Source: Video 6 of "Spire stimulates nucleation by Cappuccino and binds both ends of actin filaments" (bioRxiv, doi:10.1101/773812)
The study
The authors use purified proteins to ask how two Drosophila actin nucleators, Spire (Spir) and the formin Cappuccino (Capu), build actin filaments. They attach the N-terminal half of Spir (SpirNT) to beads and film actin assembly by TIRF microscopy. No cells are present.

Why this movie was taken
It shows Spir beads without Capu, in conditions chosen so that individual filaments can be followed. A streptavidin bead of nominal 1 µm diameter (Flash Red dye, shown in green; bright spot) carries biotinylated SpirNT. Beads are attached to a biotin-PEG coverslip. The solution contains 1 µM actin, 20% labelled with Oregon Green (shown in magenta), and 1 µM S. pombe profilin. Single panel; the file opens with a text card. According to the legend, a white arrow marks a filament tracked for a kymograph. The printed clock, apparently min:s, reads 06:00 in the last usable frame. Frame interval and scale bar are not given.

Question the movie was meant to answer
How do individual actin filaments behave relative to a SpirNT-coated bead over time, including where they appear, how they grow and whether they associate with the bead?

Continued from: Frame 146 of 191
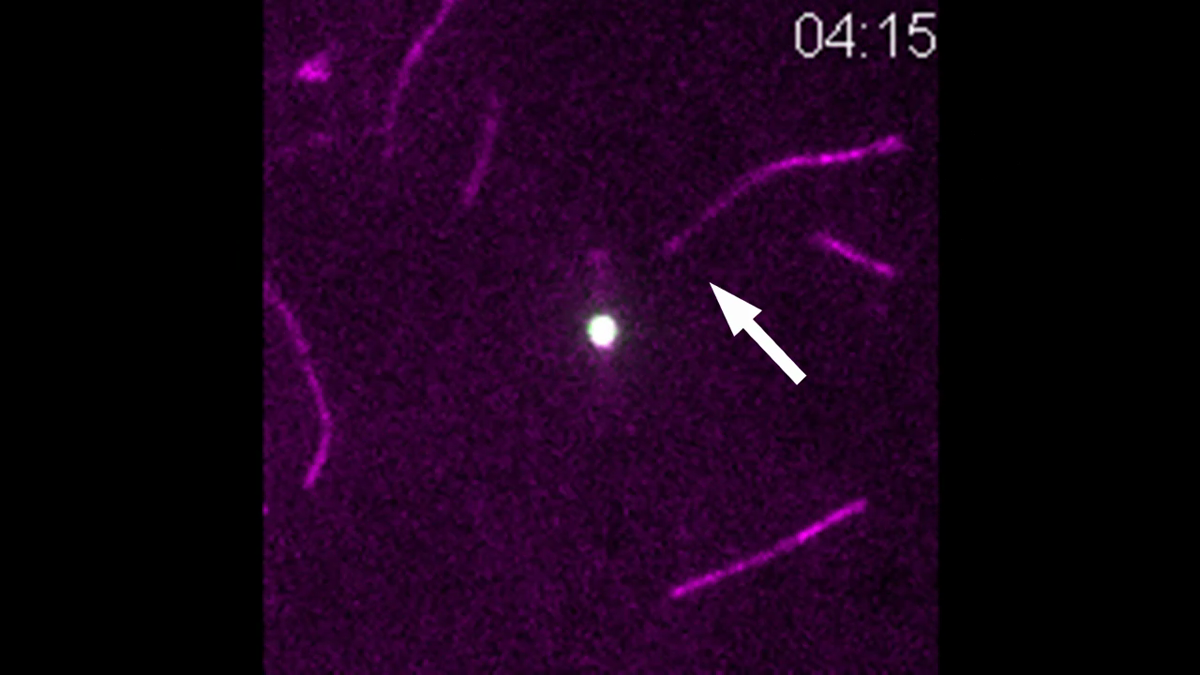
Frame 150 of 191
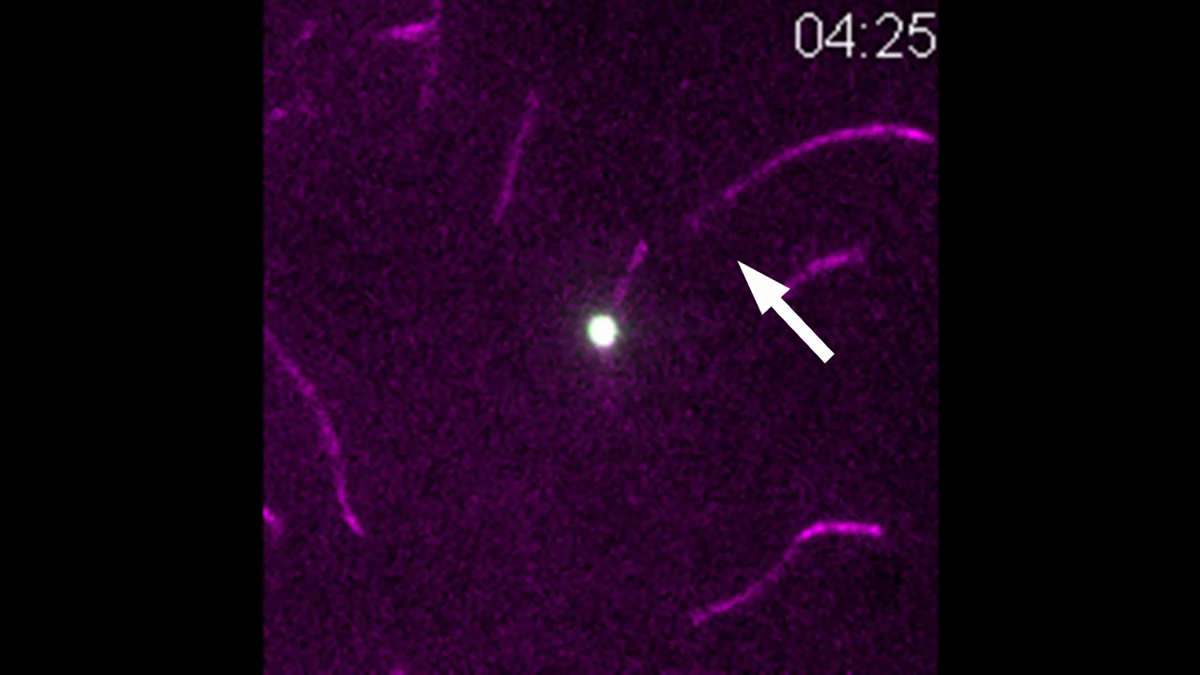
The SpirNT bead appears to hold a second, shorter filament while the first diffuses away. The faint streak above the bead sharpens into a thin filament and tilts by about 25° toward the departing one between 04:15 and 04:25, with its inner end staying beside the bead. That pivoting makes scattered light unlikely and suggests an end tether, although its innermost part is lost in bead glow. Its tip reaches from about two to two and a half bead diameters out, but movement down into the TIRF layer could account for much of this. It could be a young filament started by Spir, a captured one, or a stub from a break near the bead.

The arrowed filament's inner end stays about three diameters away at 04:20, then reaches roughly four at 04:25, while visible length remains about eight to nine. This shift of the whole filament strengthens the case for release, while neighbouring free filaments similarly bend and turn.

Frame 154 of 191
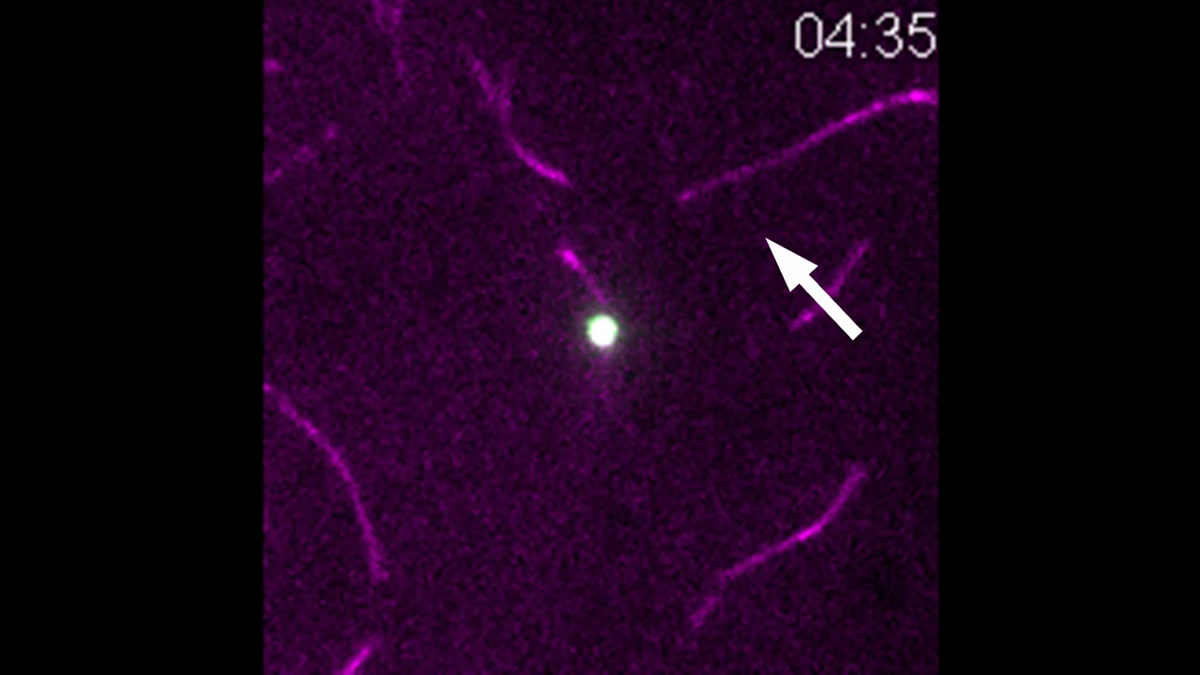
The SpirNT bead is holding the second filament by one end, and the filament pivots freely there. In ten seconds it swings through about 50°, crossing from one side of the bead to the other, yet its tip stays about two and a half bead diameters out. The faint streak beneath the bead does not turn with it, so scattered light no longer explains this signal. Its tip is bright while its inner part is dim, as expected if it slopes down into the TIRF layer from a higher attachment. At ten subunits per second it would gain only about 0.3 bead diameters, too little to resolve here, so stalled and growing ends look alike. Spir nucleation, capture and a leftover stub all remain possible.

The arrowed filament is now free: its inner end wanders four to five diameters from the bead as its arch changes to an S and then nearly straightens. It does not rebind. The forked filament above probably reflects overlap with another, since no branching factor is listed.

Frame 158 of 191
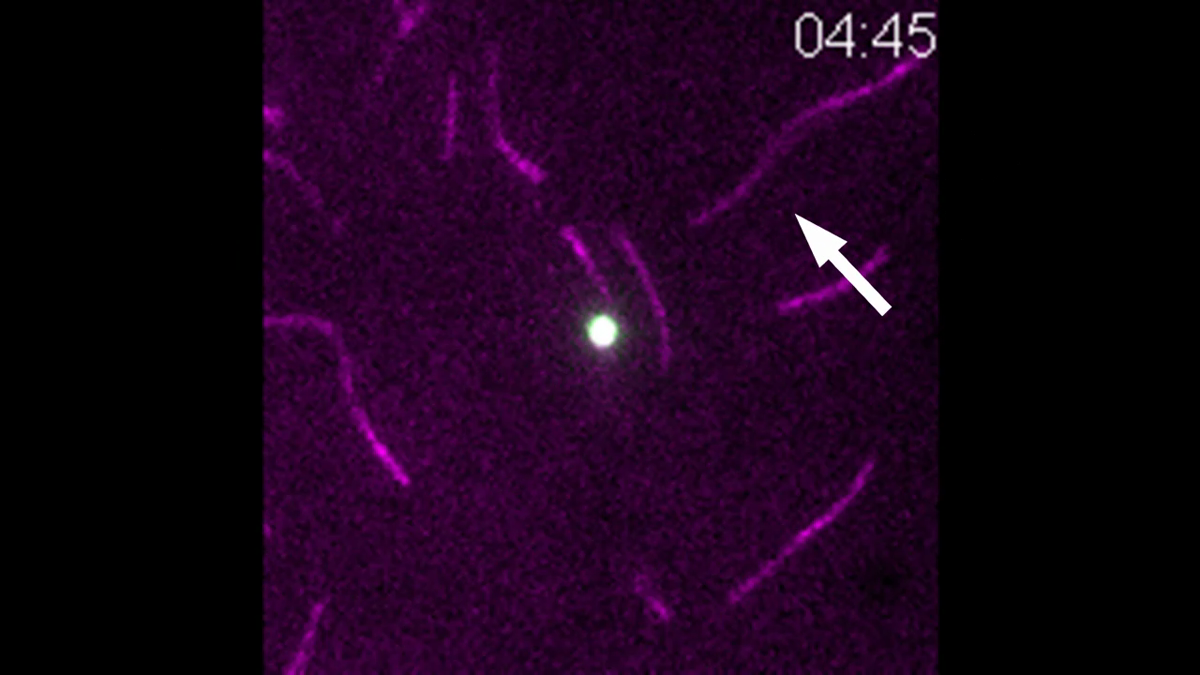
The SpirNT bead probably keeps its second filament while another filament passes, showing that proximity alone is not retention. At 04:40 actin beside the bead looks brighter and curves past its edge, probably because two filaments overlap. By 04:45 they separate: one still points to the bead, while a curved filament about five bead diameters long lies beside it, clear of its surface. Growing that length in ten seconds would need well over 100 subunits per second, so the newcomer was preformed, drifting in or briefly touching the bead. The held tip moves from about two and a half to three diameters out, compatible with growth, though settling into the TIRF layer could contribute.

A free filament far from the bead probably breaks: it shortens from nearly eight to six diameters as a fragment of about one and a half appears nearby. Again, immobilised Spir is an unlikely cause. The fork above resolves into two separate filaments, supporting overlap, and the arrowed filament remains free.

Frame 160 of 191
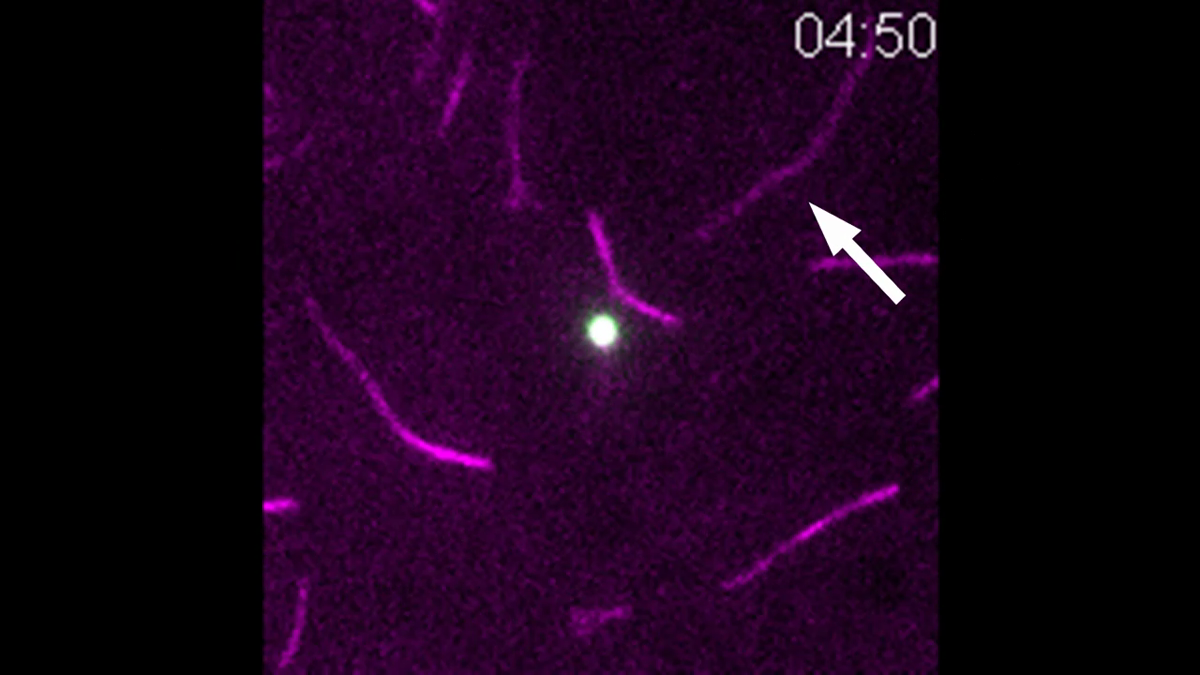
The SpirNT bead's hold on the second filament is now uncertain. The two actin filaments that lay side by side at 04:45 are replaced by one bright, bent shape about five bead diameters long, whose elbow sits roughly one diameter from the bead with no actin visible bridging the gap. Its length matches the passing filament, which may have shifted and bent while the held one was released or rose out of the TIRF layer. Alternatively, the held filament pivoted across and overlaps the passer: the outer tip is still about three diameters from the bead's edge. Extra brightness cannot settle this, because a free filament elsewhere also brightened as it moved. No crosslinker or branching factor is listed, so a chance crossing is more likely than a bundle or branch.

The arrowed filament stays free: its outer part swings while its inner end remains about four diameters from the bead, without rebinding. Neighbouring filaments likewise drift and bend, and five seconds is too short to measure growth.

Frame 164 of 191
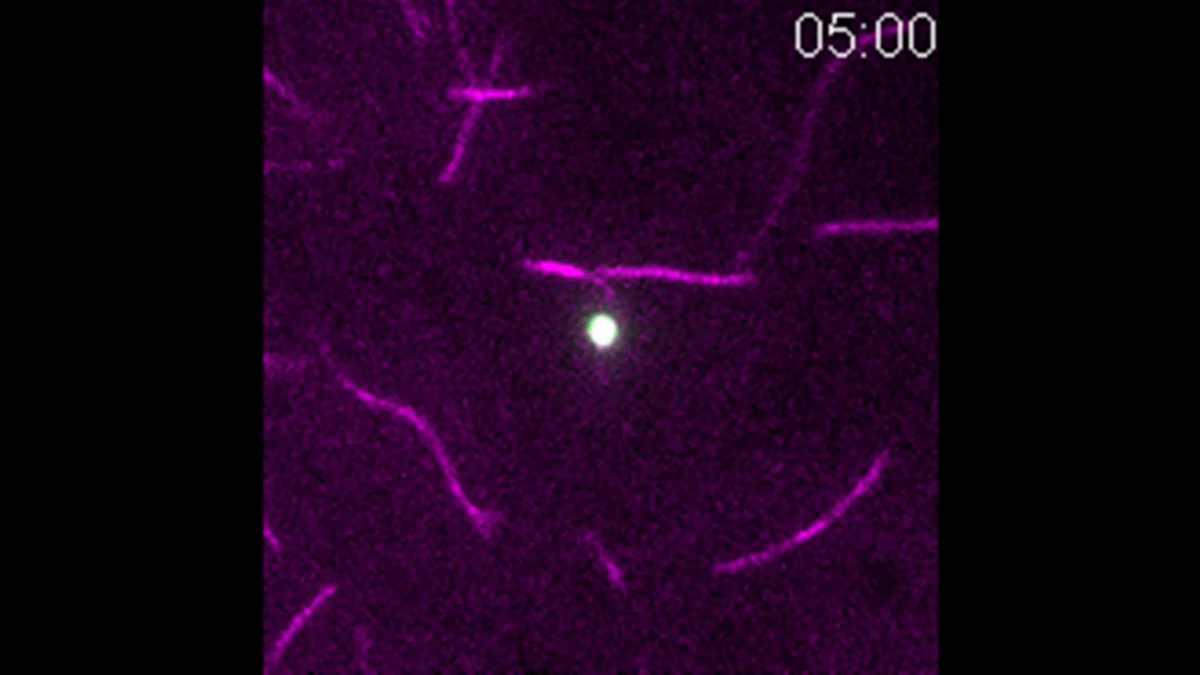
The SpirNT bead is still holding its second filament, which resolves the doubt at 04:50: the elbow was probably two overlapping filaments rather than one bent filament that had drifted free. By 04:55 a dim inner stretch of actin again links the bead to a short filament, while the passing filament crosses in front of it. By 05:00 the passer has slid sideways by nearly a bead diameter, leaving the held one bending away on the other side. The two share no lasting joint, so this is a crossing rather than a branch or bundle.

The held tip swings roughly 45° in ten seconds yet stays about three bead diameters out, while the base remains at the bead, as expected for a pivoting end attachment. Growth is too small to resolve over this interval, and the held end's polarity and the filament's origin remain unknown.

The formerly arrowed filament stays free and dims, probably rising partly out of the TIRF layer; its near end is still four to five diameters from the bead.

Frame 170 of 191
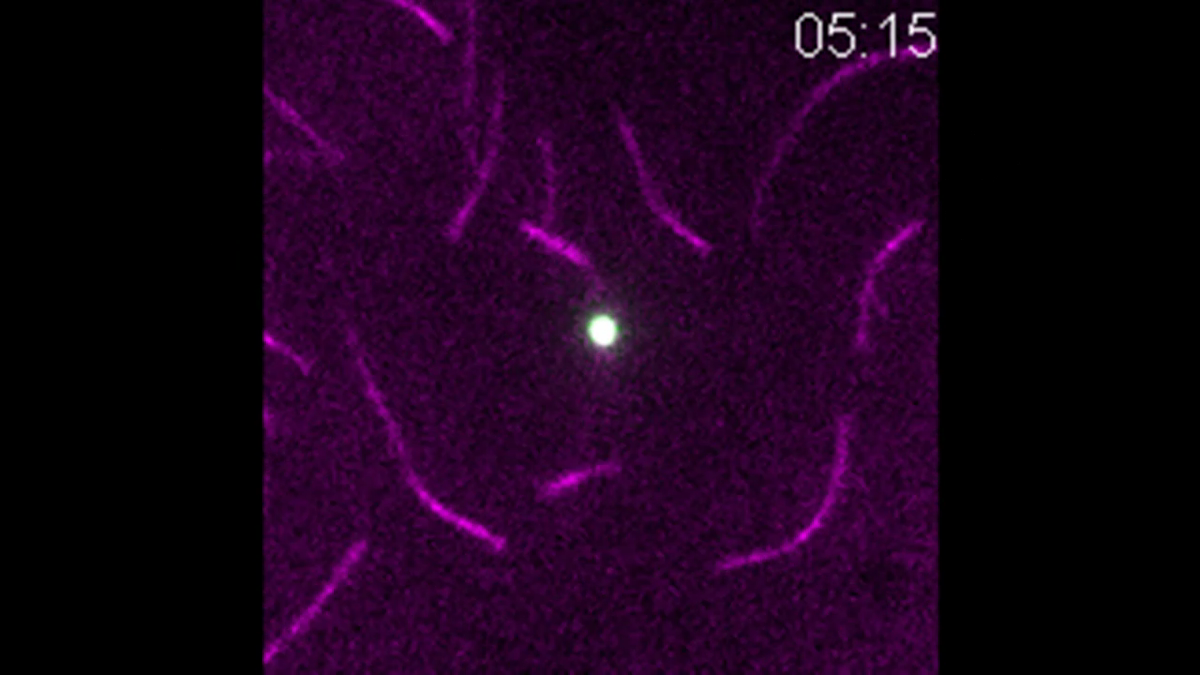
The SpirNT bead keeps hold of its second filament, which now also appears to be growing. From 05:00 to 05:15 the filament swings and straightens, then bows, while its dim inner part stays beside the bead. Its tip now reaches nearly four bead diameters out. Unbending explains some of the recent gain, but the tip was only about two and a half diameters out at 04:25. That is very roughly ten subunits per second, the rate of the first held filament, although settling into the TIRF layer may contribute. Growth with continued retention weakens the stalled-end alternative and again favours a held pointed end with a free barbed end outward. It does not separate nucleation from capture or regrowth of a stub.

The passing filament provides the contrast: it leaves and turns until its nearest end is about four diameters away, so crossing near Spir did not trap it. A short filament meeting the held one's outer part at 05:15 drifted in from the former fork, which makes it a probable chance encounter rather than a branch.

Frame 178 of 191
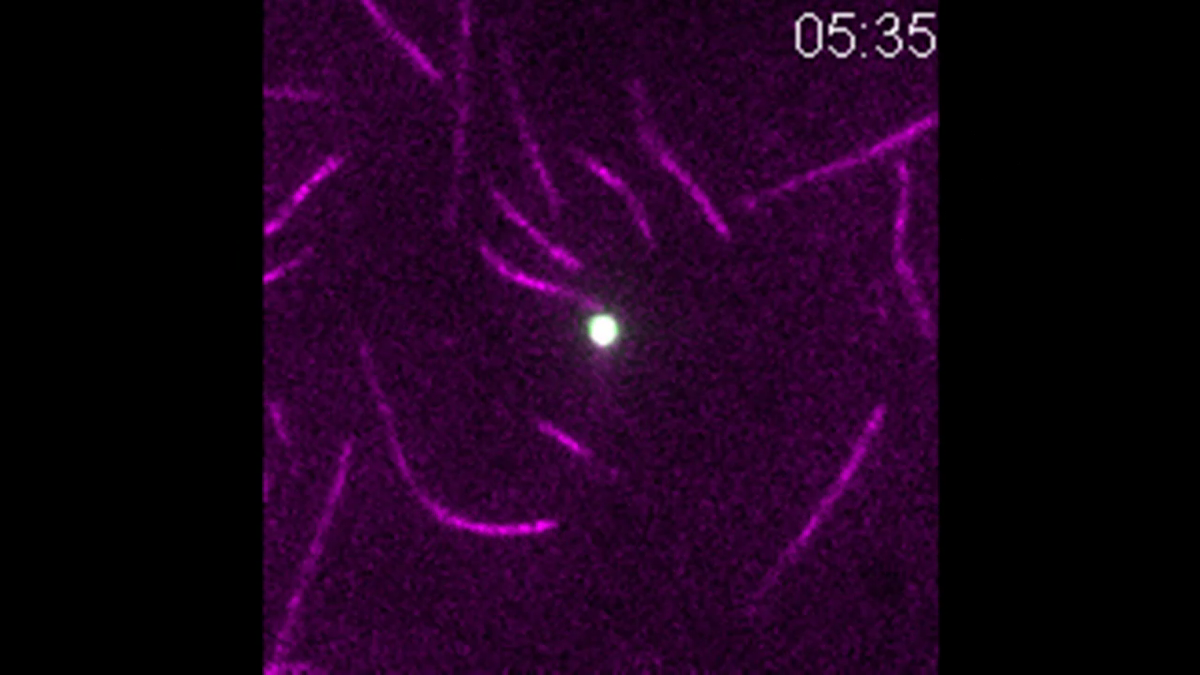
The SpirNT bead still holds one filament end while other filaments come close and leave, so contact with Spir's surroundings does not ensure capture. At 05:25 another filament crosses the held one's outer part, and at 05:30 two others lie alongside or converge with it near the bead, resembling a small aster. By 05:35 these have separated, their nearest ends roughly two or more bead diameters away, while a single filament still reaches the bead's edge. That is most simply the same held filament, although the overlap makes its identity slightly uncertain. The quick separation supports the chance-encounter reading of 05:15 over branching or bundling.

The held filament's tip moves from about four to slightly over four and a half bead diameters out. About half a diameter in 20 seconds fits ten subunits per second, but swinging and unbending could contribute. A short filament below the bead turns, comes within roughly two diameters at 05:30 and moves away again. The held filament's origin remains unknown.

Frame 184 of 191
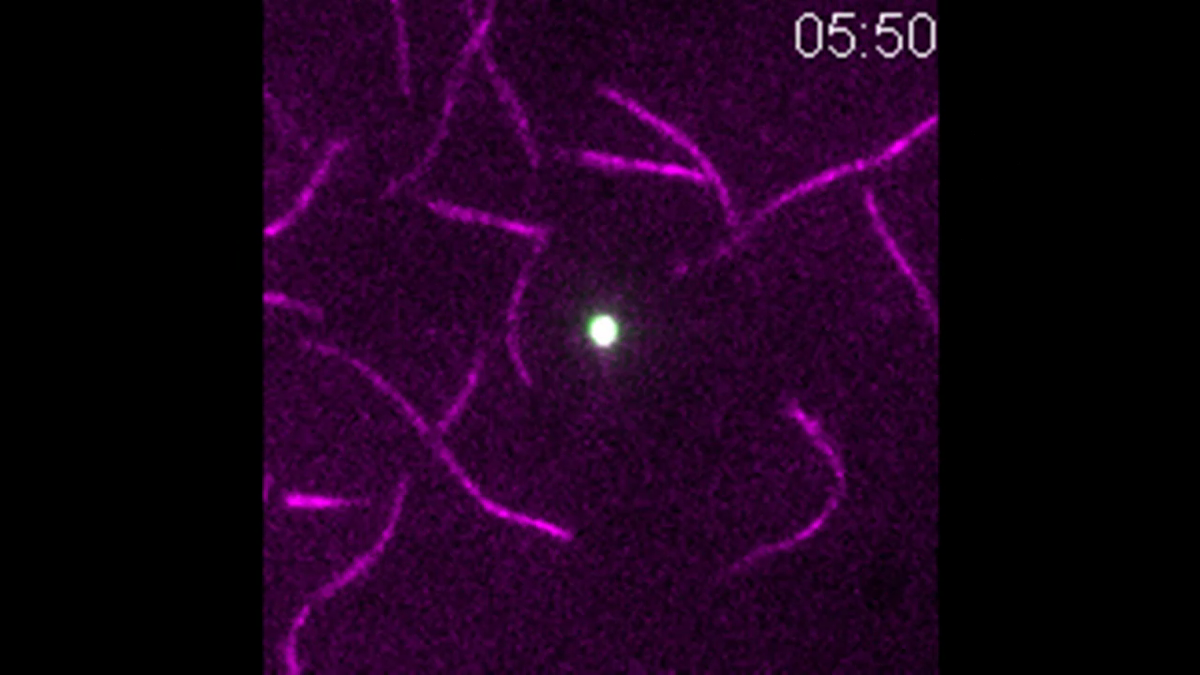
The SpirNT bead has probably released its second filament, leaving no visible actin attached. At 05:40 the filament still reaches the bead's edge. By 05:45 its dim inner end lies nearly two bead diameters away, while its outer tip has shifted outward by about one diameter and its length stays near four and a half. Growth would supply only about 0.15 diameters in five seconds, so the whole filament moved, as in the first release. By 05:50 the likely same filament has turned and bent alongside the bead, more than two diameters from its edge, which makes simple lifting of its inner part out of the TIRF layer less likely.

This second retention lasted at least about 90 seconds, again consistent with a reversible Spir–actin contact, although breakage at the bead remains possible. Another filament comes within about two diameters at 05:45 and moves away uncaptured. The angled contacts at 05:50 are probably chance encounters between preformed filaments, and no replacement appears at the bead.

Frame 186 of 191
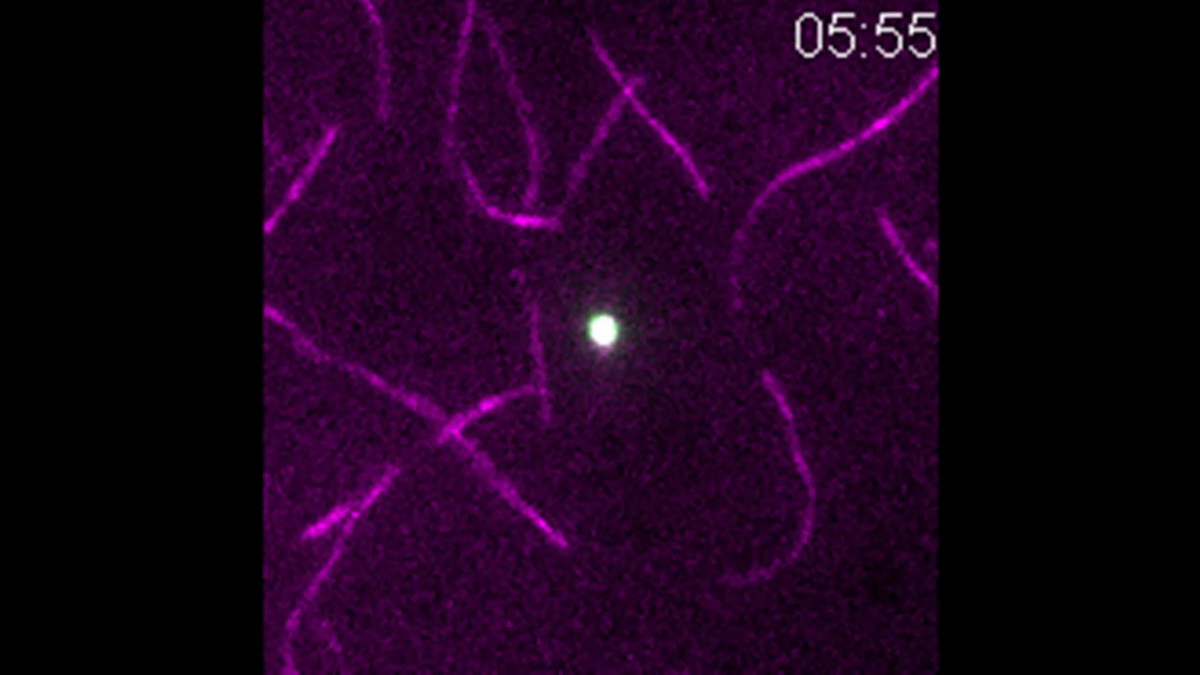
The SpirNT bead remains without a visible filament, and the one it probably released is diffusing freely. That filament straightens and drifts sideways until its middle lies about one and a half bead diameters from the bead. Both ends are farther away, and its length is still near four and a half to five diameters. A held filament would keep one end at the bead, so this supports release, although identity still rests on similar length and position. It has not reattached, but it has not visibly touched the bead either, so this is a weak test of recapture.

The angled contacts also prove temporary. In one pair above the bead, the meeting point moves from near one filament's lower end to near its upper end, which a fixed branch could not do. Another short filament swings about 30° and now overshoots the long filament it had abutted, touching the released filament at its other end. These are crossings of mobile filaments; five seconds is too short to measure growth.

